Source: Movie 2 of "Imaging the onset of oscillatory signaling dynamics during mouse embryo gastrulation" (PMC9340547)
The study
The authors adapt a commercial light-sheet microscope (Zeiss Lightsheet Z.1) with a perfusion culture chamber and a new mounting method, to grow and film living mouse embryos from gastrulation to early organ formation. They use it to study segmentation clock signalling with fluorescent reporters.

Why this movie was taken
It is part of the tests of the culture and imaging setup. An R26-H2BmCherry+/- embryo, untreated, is filmed from E7.5 for about 24 h, before being stained for marker mRNAs. H2BmCherry (red) is a bright marker of nuclei; it does not report signalling. Only the ectoplacental cone is held in agarose; the rest of the embryo is free in medium. Both panels are maximum intensity projections of the same embryo: top, posterior view; bottom, distal view. Each stack has 120 slices, 7.5 µm apart, taken every 10 min (561 nm laser at 1.2% power, 200 ms exposure). The printed clock is hr:min, from 00:00 to 23:40. Scale bar 200 µm.

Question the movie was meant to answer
How does an embryo with this nuclear marker grow and change shape while cultured and imaged on this microscope?

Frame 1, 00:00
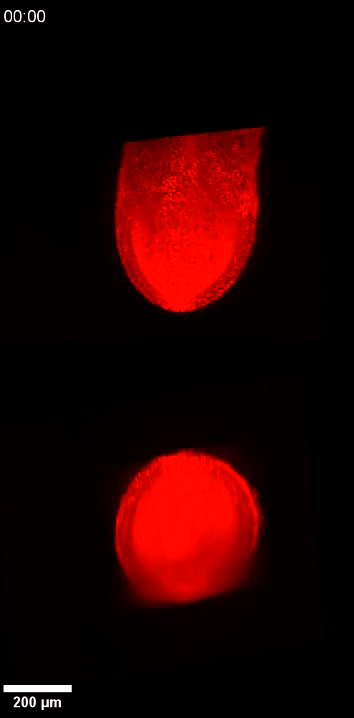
This is a whole mouse conceptus at E7.5, around late gastrulation, still shaped as a cup. In embryos of this stage the epiblast, a thick and crowded epithelium, lines the inside of the cup. At the posterior primitive streak its cells leave the epithelium and spread between epiblast and outer endoderm as mesoderm, while the node forms near the distal tip. The proximal part is extraembryonic and builds the yolk sac, amnion and allantois. Over the next day, normal development would raise the headfolds, start the heart and form the first somites. H2BmCherry marks chromatin, so it shows where nuclei lie and how densely they are packed, but not their fate or signalling. The test is whether the embryo keeps growing and reshaping under perfusion and repeated illumination, held only by its ectoplacental cone.

At the start the cup is smooth and intact, about 420 µm wide, with its proximal end cut off by the imaged volume. Nuclei crowd into a bright distal core, probably epiblast with mesoderm, inside a thinner outer layer that is probably endoderm. Proximally, separate nuclei fit thinner extraembryonic tissue. No headfolds or somites can be made out. The far, probably anterior, side is blurred by scattering, so its weaker signal need not mean fewer cells.

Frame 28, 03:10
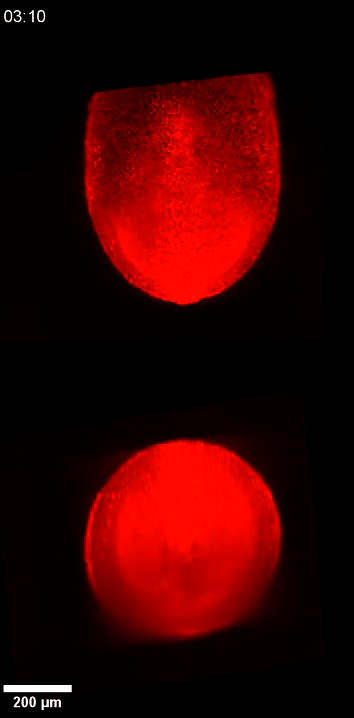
The conceptus is expanding quickly and evenly, probably by filling its internal cavities with fluid as well as by cell division. The cup widens steadily from about 420 to 580 µm in just over three hours, staying smooth and round, which nearly doubles its cross-section. Even the fast divisions known for gastrulating epiblast would struggle to do that alone. In embryos of this age the exocoelom opens within the extraembryonic mesoderm and expands (PMC3163621); fluid moved in by the surrounding tissues would stretch the walls, but this movie cannot report where fluid goes. Nuclei scattered over a dimmer proximal wall fit such thinning. The crowded core broadens too, so embryonic tissue is spreading as well.

A proximodistal band of dense nuclei now stands out along the posterior midline, probably the primitive streak, perhaps with the allantois base proximally. The dim zone between core and rim has widened, so the rim in distal view is probably not only endoderm, as I suggested, but also wider proximal yolk sac. No headfolds are clear yet.

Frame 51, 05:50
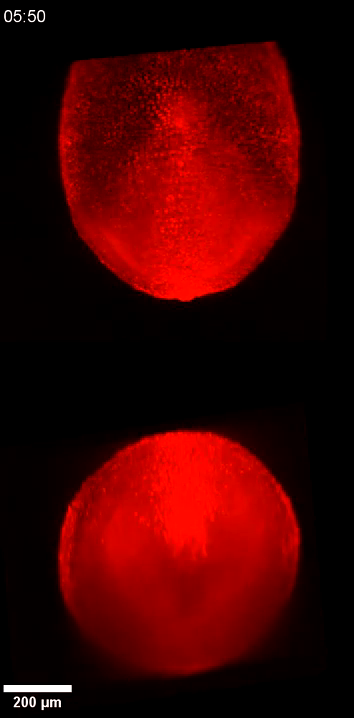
The conceptus keeps inflating at nearly the same pace, from about 580 to 705 µm wide, but its regions now respond differently. The proximal wall bulges and its nuclei become more widely spaced, while the distal embryonic part tapers below a shoulder on each side. This fits fluid filling the exocoelom and stretching thin yolk sac more than the thicker embryonic epithelium, so "evenly" no longer describes the growth.

The densest nuclei, first spread broadly across the posterior half, gradually resolve into a midline stripe that stops near the distal tip. That is where the streak's anterior end and the node are expected; the darker midline gap just ahead may be the node region or a shallow groove. Lateral tissue is probably thinning and spreading, although dimmer, deeper signal alone could sharpen the stripe. It does not prove cells converged. A compact spot at the stripe's proximal end is probably the allantoic bud. Headfolds remain unclear.

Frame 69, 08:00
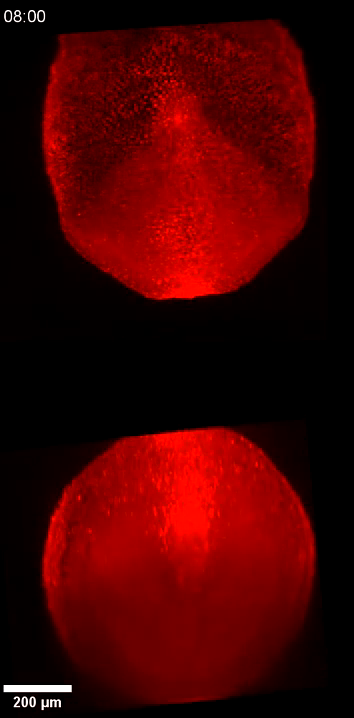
The yolk sac keeps inflating with no sign of slowing: the conceptus widens from about 705 to 800 µm in just over two hours, again probably driven mostly by fluid in the exocoelom. The embryonic part reshapes differently. Its sides straighten below sharper shoulders and its rounded tip flattens, as if the expanding rim is pulling the cup open, although growth of the epiblast could contribute.

The boundary between tissues has become clear on the posterior side, where densely nucleated embryonic tissue forms a tent against the thinner yolk sac. The compact spot sits at its apex, which strengthens its reading as the allantoic base or bud, but it has not visibly elongated.

Distally, a faint midline tongue now tapers ahead of the dense streak, where I had noted a darker gap. It may be node or axial mesendoderm, but nuclei alone cannot identify it. The posterior wall now bulges beyond the imaged volume, so the stripe's apparent narrowing there is not reliable evidence of convergence. No headfolds are distinguishable.

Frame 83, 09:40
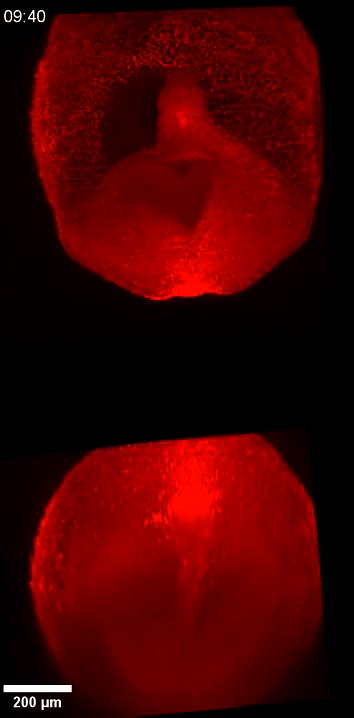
The conceptus keeps expanding, to at least 855 µm wide. Its posterior wall now bulges out of the imaged volume, so the dark openings are almost certainly windows onto fluid-filled cavities rather than tears. They spread smoothly from the midline while the outline stays taut.

Through the proximal window, a blunt column of cells projects into the exocoelom; this is very probably the allantois. The compact spot lies within the column, not at its tip, so an allantois already growing may have been hidden when I called it unelongated. The newly exposed length cannot be read as growth in this interval. The thin sheet at its base is probably the amnion, separating the exocoelom from the amniotic cavity below.

Distally, the midline tongue has become sharper and reaches further anteriorly. That fits axial mesendoderm extending ahead of the node, although midline folding could also concentrate nuclei. The tip is now slightly indented, perhaps the node pit or a midline groove.

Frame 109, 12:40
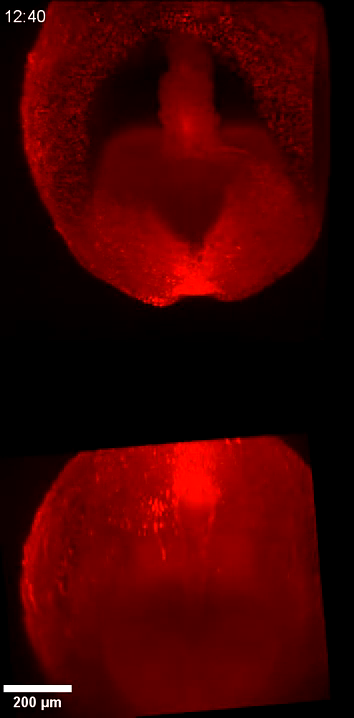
The allantois now stands as a thicker, straight column with a lumpy surface, reaching far into the exocoelom toward the proximal end. In normal development it grows to meet the chorion, which I cannot identify here. Part of the added length was uncovered as the window widened, but the broader column and longer stretch beyond the compact spot suggest real growth.

Visible expansion has slowed, to about 905 µm from 855 in three hours, although one side now meets the edge of the imaged volume. Behind the allantois base, faint rounded shoulders have appeared on both sides; they could be early headfolds or a swelling amnion.

Distally, the notch deepens, and the midline tongue fades into two thin lines ahead of the node region. This fits a groove or the borders of the notochordal plate, weakening my reading of a mesendoderm tongue advancing. On one flank, a small patch of bright nuclei spreads and sends a short strand anteriorly. These are probably surface endoderm cells, but tilt may favour that side. No somites are resolved.

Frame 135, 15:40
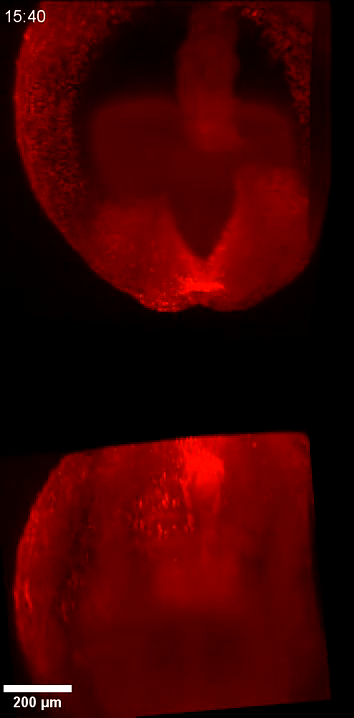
The conceptus keeps expanding. One side is clipped, but the distance from the midline notch to the free edge grows from about 500 to 540 µm, so the slowing I reported at 12:40 was probably partly clipping.

The rounded shoulders behind the allantois rise roughly 80 µm and broaden. In distal view, paired tissue fields form ahead of the node region, with a faint midline line continuing between two dim lobes further anteriorly. Together these favour neural plate and early headfolds rising beside a midline groove, although the amnion could still form the shoulders' outline. On one flank of these fields, from about 15:00, a faint rounded block roughly 100 µm long becomes bounded by two shallow notches. It may be paraxial mesoderm beginning to segment, but one block without a partner is weak evidence.

The allantois now runs out of view proximally, so neither its length nor any contact with the chorion can be judged. Its compact spot fades gradually, perhaps as cells disperse or leave the volume. The streak's shrinking is likewise mostly posterior tissue leaving the volume.

The patch of bright nuclei beside the node region spreads into separate points, which fits stretching or migrating surface endoderm.

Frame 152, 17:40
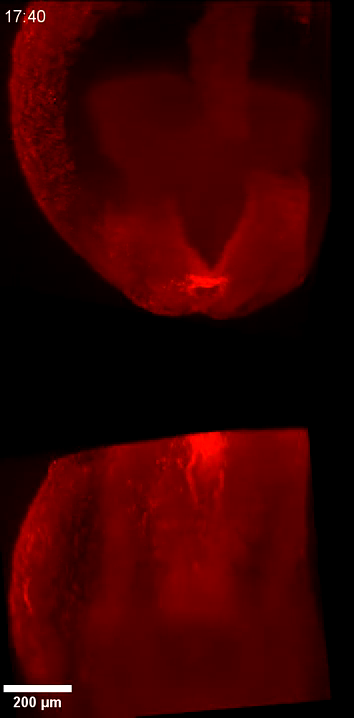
The anterior embryonic tissue is folding up into two lobes, almost certainly the headfolds. The shoulders behind the allantois rise about another 70 µm; their single smooth crest gradually gains a midline dip, and their sides become pinched in below. A swelling amnion should stay one taut dome, so it is now the weaker explanation. The dip is probably the neural groove, though the allantois overlies part of it.

Around the node region, two lines of bright nuclei sharpen. They run forward from the sides of the dense streak end and draw slightly closer together anteriorly, framing a dimmer strip. They probably mark the edges of the node pit or notochordal plate, as I suggested at 12:40. Beside them, the bright nuclei spread away from the midline and gradually dim, consistent with surface endoderm dispersing or leaving the best-imaged region.

The block on one flank stays bounded by its two notches, which drift about 30 µm anteriorly together, so it is now a better candidate for an early somite. Faint transverse bands also cross the other flank but are too weak to pair with it. The midline-to-free-edge distance grows by only about 20 µm, and drift or turning could account for that.

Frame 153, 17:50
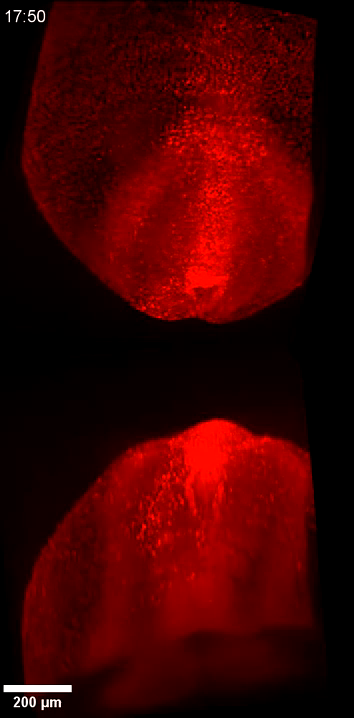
The posterior body axis proves intact: the primitive streak still runs as one dense band of nuclei for roughly 450 µm, from the node region to a broader apex near the allantois base, with scattered yolk sac nuclei beyond. The whole wall reappears in one 10 min step while the far anterior end is lost, so the imaged volume was very probably moved posteriorly. This confirms that the windows were not tears and that the streak's shrinking was tissue leaving the volume. The headfolds and allantois are now cut off or overlain, not regressed.

The surface nuclei beside the node, which had dimmed, return in the same step, and some now show on the other flank too. Their dimming, and part of their one-sidedness, therefore came from how the embryo was viewed. The rounded block on one flank also returns, with notches about 90 µm apart, which fits a forming somite.

At the streak's distal end, bright tissue borders a small dark hollow, which supports a node pit, although nuclei alone cannot prove it.

The free yolk sac edge sits about 40 µm further in although the node region has barely moved, and the wall dips beside a bulging midline. Slight yolk sac deflation is possible, but so is tilt during repositioning.

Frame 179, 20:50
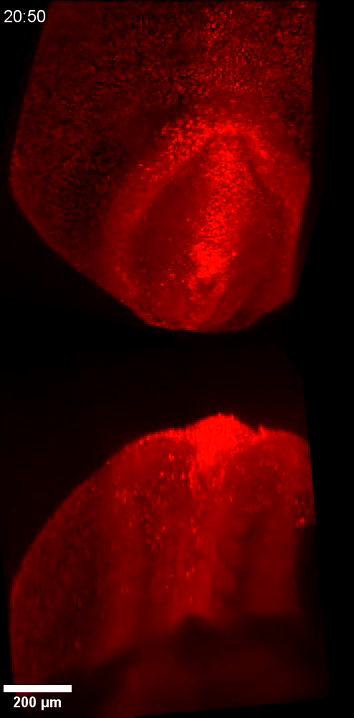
The embryo is lengthening its trunk. The dense distal end of the streak shifts gradually about 60 µm proximally, but the hollow at the node region moves only about 15 µm; the distal tip extends by roughly 40 µm, so more axis now lies ahead of the hollow mainly because tissue is carried forward from it. In normal development the node regresses relative to the axis like this, laying down notochord, although tilt could mimic part of the shift.

Ahead of the streak, the rounded blocks on one flank sharpen and travel about 60 µm anteriorly, and a third notch deepens behind them, giving boundaries roughly 90 µm apart. They are probably the first somites, with boundaries added from front to back in paraxial mesoderm. Matching blocks are unclear on the other side, so I would not count pairs. Between the flanks, two faint parallel lines about 90 µm apart have emerged along the midline, perhaps neural groove walls or notochordal plate edges.

Posteriorly, the embryonic border tightens into a crisp teardrop, with a furrow beside the streak's proximal end, perhaps early body-wall folding. The surface nuclei beside the node thin out, mostly after 19:40, consistent with dispersing endoderm.

The free yolk sac edge moves about 35 µm outward, so the possible deflation was probably repositioning or transient.

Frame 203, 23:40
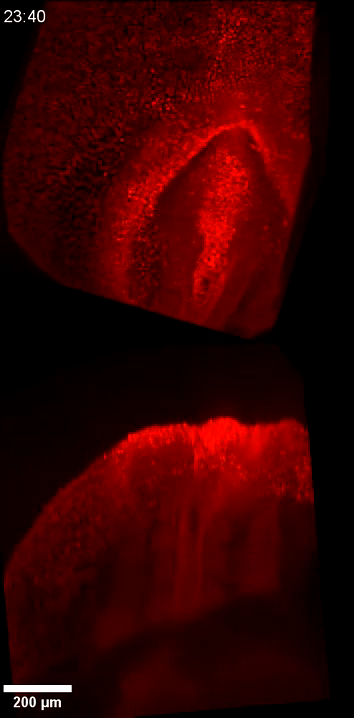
The posterior body is folding away from the yolk sac, probably the start of its body folds. The rim of embryonic tissue gradually sharpens into a crisp arch with a deeper furrow beside the streak, most clearly after 22:10. In distal view the neighbouring walls rise almost level with the midline bulge, so the streak now sits in a recess. The streak stays dense but narrows toward its node end, and a clearer ring of nuclei surrounds the hollow there. Because that hollow barely shifts, continued node regression is not shown.

The two midline lines sharpen and draw together, from about 90 to 55 µm apart, which fits neural groove walls approaching each other, though a narrowing notochordal plate remains possible. The narrowing starts before the volume is clipped, so clipping alone does not explain it, but it may add to it.

From about 22:10, the distal end is cut along a straight line as it leaves the imaged volume. The loss of bright surface nuclei here is therefore largely clipping, not endoderm dispersal. The somite-like blocks weaken on their flank as well, so no total can be given.

The free yolk sac edge moves another 15 to 20 µm outward, almost to the edge of the view. After nearly 24 h, the embryo has grown and folded without visible collapse.

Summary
The gastrulating mouse conceptus couples growth of its embryonic tissue along the primitive streak to inflation of its extraembryonic cavities. H2BmCherry shows where nuclei lie, not what the cells are. From 00:00 to 08:00 the conceptus widened from about 420 to 800 µm, probably too fast for division alone, so fluid probably filled the exocoelom. The yolk sac bulged and thinned while the embryonic part flattened, and the streak stood out as a dense midline band. By 12:40 a column, very probably the allantois, projected into the exocoelom, and midline lines ahead of the streak suggested a groove or notochordal plate. Between 12:40 and 17:40 paired anterior lobes rose, almost certainly headfolds, and from about 15:00 a notched block appeared on one flank ahead of the node. At 17:50 the imaged volume was very probably moved, revealing an intact streak ending at a likely node pit. By 20:50 the flank carried blocks about 90 µm apart that had moved anteriorly, probably the first somites, though no pairs could be counted. By 23:40 two midline lines had drawn together, perhaps neural groove walls, and the posterior rim had become a sharp arch beside a furrow, probably the start of body folding.

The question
The movie answers this partly. It shows clearly that this embryo kept expanding and changing shape in sequence: a smooth cup (00:00), an inflated yolk sac with a flattened embryonic part (08:00), an allantois (12:40), headfolds (17:40), somite-like blocks on one flank (clearest from 17:50 to 20:50), and a streak framed by a posterior fold (17:50 to 23:40). It shows no lasting collapse or obvious tissue breakdown. The final size and stage remain uncertain, because the embryo outgrew the imaged volume, the view shifted at 17:50, deep anterior tissue was dim, and somite pairs could not be counted. With one embryo and no unimaged or in utero comparison here, the movie cannot show that growth was normal in rate or unaffected by light.

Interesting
First, yolk sac inflation coincides with the embryonic cup flattening before 08:00, so cavity pressure may help open the cup. The timing is clear, but the cause is a guess. Draining the exocoelom or briefly blocking ion pumping, while tracking epiblast shape and division, would test it.

Second, bright nuclei gather beside the node region on one flank from about 09:20 and spread until 17:40. They may be surface endoderm dispersing. I am moderately confident of the spreading, but much of the left-right difference and the later dimming was probably viewing geometry: when the view moved at 17:50 the nuclei brightened at once and some appeared on the other flank. An endoderm reporter imaged from several angles would separate these.

Third, a compact spot marks the allantois base from the first hours, distinct by about 04:40, then fades by 15:40. It could be a progenitor core organising allantois growth, or a germ cell cluster. Identity is very uncertain, and cells may simply have left the volume. Brachyury and germ cell markers, with photoconverted cells tracked, would distinguish these.

